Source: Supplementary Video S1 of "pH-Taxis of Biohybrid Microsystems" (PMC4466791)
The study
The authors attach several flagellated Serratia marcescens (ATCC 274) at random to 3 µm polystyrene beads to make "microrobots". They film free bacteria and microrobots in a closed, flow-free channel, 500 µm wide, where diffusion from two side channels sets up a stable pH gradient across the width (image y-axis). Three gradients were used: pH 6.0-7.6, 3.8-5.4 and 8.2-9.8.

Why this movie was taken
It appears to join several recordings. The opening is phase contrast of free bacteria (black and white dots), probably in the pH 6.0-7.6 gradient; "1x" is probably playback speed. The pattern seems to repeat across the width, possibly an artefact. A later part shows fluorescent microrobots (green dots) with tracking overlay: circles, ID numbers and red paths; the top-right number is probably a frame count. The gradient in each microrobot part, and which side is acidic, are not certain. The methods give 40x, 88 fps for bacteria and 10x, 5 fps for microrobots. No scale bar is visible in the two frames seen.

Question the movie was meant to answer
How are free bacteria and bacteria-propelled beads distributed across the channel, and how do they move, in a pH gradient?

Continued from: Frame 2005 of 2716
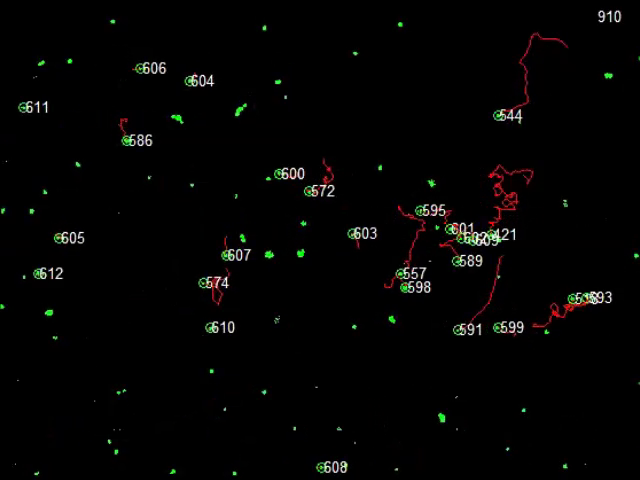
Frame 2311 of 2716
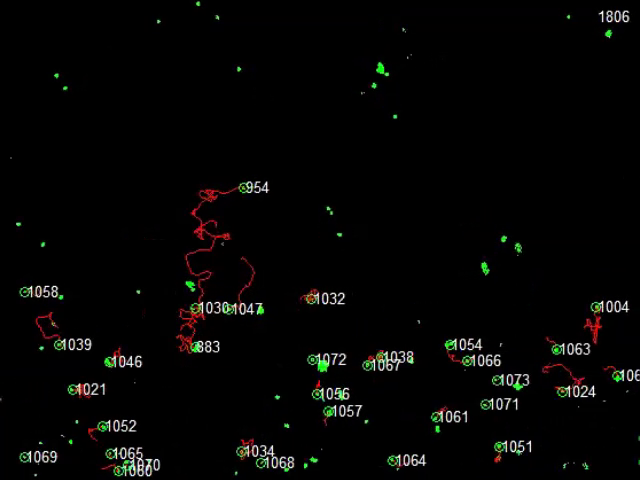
The bead-carrying bacteria have now shifted as a population toward the margin favoured by earlier long tracks, with the same redistribution seen when this recording was first shown without tracks. Microrobots leave the opposite third progressively, and the half nearest the favoured margin goes from just over half of them to more than three quarters, including nearly all those tracked. Some beads and large clumps remain behind.

Individual paths show how irregular that drift is. Bead 883 winds and doubles back, yet travels a substantial distance toward that margin before tangling locally. Beads 700 and 795 knot in mid-channel for perhaps a minute with little progress across it. Circled beads still head toward the margin roughly a third more often than away. Uniform cross-channel flow or diffusiophoresis should have carried the knotted beads too, so bacterial propulsion with a weak bias, probably from pH sensing, fits better, though position-dependent transport is not excluded.

Beads 700 and 704 end displaced opposite ways along the channel, and circled beads now show no clear average shift along it, so residual flow is weak here. Their speed is also much the same across the channel, which gives no support to motor slowing as the cause. Which side is acidic remains unstated, so the tracks cannot show whether the bacteria seek near-neutral pH.

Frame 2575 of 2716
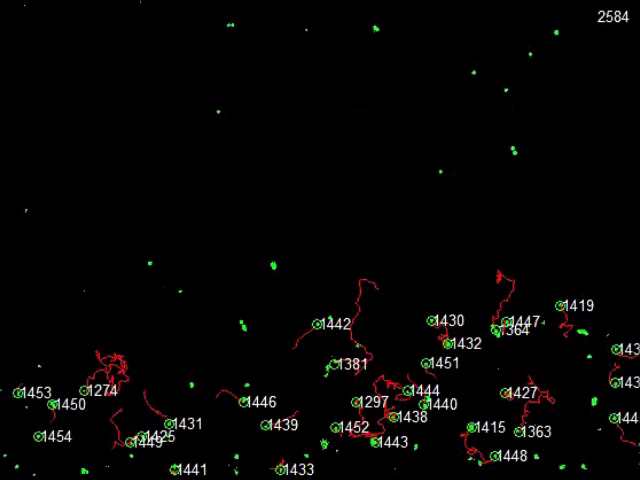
The microrobots remain concentrated in the half nearest the favoured margin, and the swarm seems to be approaching a plateau. Mid-channel empties a little further, with all circled beads in that half at the end, but they still spread through it and are only moderately denser toward the wall.

Individual beads show the opposing movements such a balance needs. Late on, 1381 and 1364 head mainly toward the margin. In contrast, 1243 moves away from it for a time, 1297 approaches and then turns partly back, and 1274 tangles with little progress. Circled beads still head toward the margin about a quarter more often than away, mainly those nearer mid-channel; next to the margin the two directions balance. Attached bacteria thus probably bias the average path only weakly, while motor switching and Brownian rotation keep redirecting each bead. Confinement near the wall could also help hold the swarm there.

I leaned too much on tracked beads: those remaining in the opposite half are almost all uncircled, so the tracks underrepresent them. These stragglers move at less than half the speed of circled beads, so many probably carry few or poorly swimming cells, as beads left scattered did in an L-serine gradient (PMC4995368).

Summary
Serratia marcescens swims with rotary flagellar motors. By analogy with E. coli, where Tar and Tsr respond oppositely to pH (PMC4063634), pH receptors probably set how long runs last, so a random walk acquires an average drift. Free cells, titled "bidirectional pH taxis", held a mid-channel band while exchanging places (frames 151–296), but its formation was not seen. Bead-carrying bacteria, initially spread across the channel, converged from both sides by about frame 613, tightened by 919 and stayed banded until the cut near 956. In the unidirectional part (1045–1603, labelled 30x), the swarm left one margin, crossed mid-channel by 1351 and became concentrated toward the opposite side, leaving stragglers. The tracked part (1696–2716) replays that same recording more slowly, so its one-sided shift is not a second experiment. Its corner number ends at 2995, about 10 minutes if it counts images at 5 fps. Paths wind and neighbours part, yet circled beads move toward the favoured margin about 1.3–1.4 times as often as away until about 2575, then about equally often. Several independently switching cells plus Brownian rotation probably explain why paths are erratic although the swarm drifts.

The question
The movie answers this partly. Distribution is clear: free cells occupy a band away from both margins (151, 283), microrobots form a central band (919), and in one other recording they shift to one side (1351, 1603; replayed in 2311, 2575), densest near that margin but still spread. Movement is also fairly clear: neighbouring beads part (1699), paths wind and reverse (2005–2575), and only the average is biased. That bias lies mainly in heading, because beads are only slightly faster toward the margin and about equally fast at all positions. Free-cell movement is known only from turnover, because they are untracked. The cause is not settled: gradients and the acidic side are unstated, and no uniform-pH or bacteria-free control appears. pH-biased swimming is likeliest. However, slow uncircled beads also drift toward the favoured margin, and a flow-like shift along the channel is plain in the bidirectional part, so position-dependent flow or diffusiophoresis could contribute.

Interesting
1. The free-cell band falls off abruptly on one flank and gradually on the other throughout its recording (151–296). Acid and alkaline avoidance may differ in strength, through unequal receptor responses. Confidence in the asymmetry is good but in its cause low, since loading or focus could do this. Reversing the gradient and tracking run lengths on each side, with pH-receptor mutants, would test it.

2. Some beads knot locally (107, 700, 1274), whereas others follow arcs (13, 591). Off-centre cells may apply torque, opposed cells may cancel thrust, or beads may touch a wall. I am confident of the variety, not its cause. Labelling cells and flagella on each tracked bead, with depth measured, would link arrangement to path.

3. A minority stays in the unfavoured region (1603, 2575), moving at less than half the speed of circled beads. Many may carry few, no or weakly swimming cells, as beads left scattered in an L-serine gradient did (PMC4995368), but harsher pH or replenishment could also keep them there. Confidence in their presence and slowness is high, in any explanation moderate to low. Tracking every bead, counting its motile cells and adding bacteria-free beads would separate these.

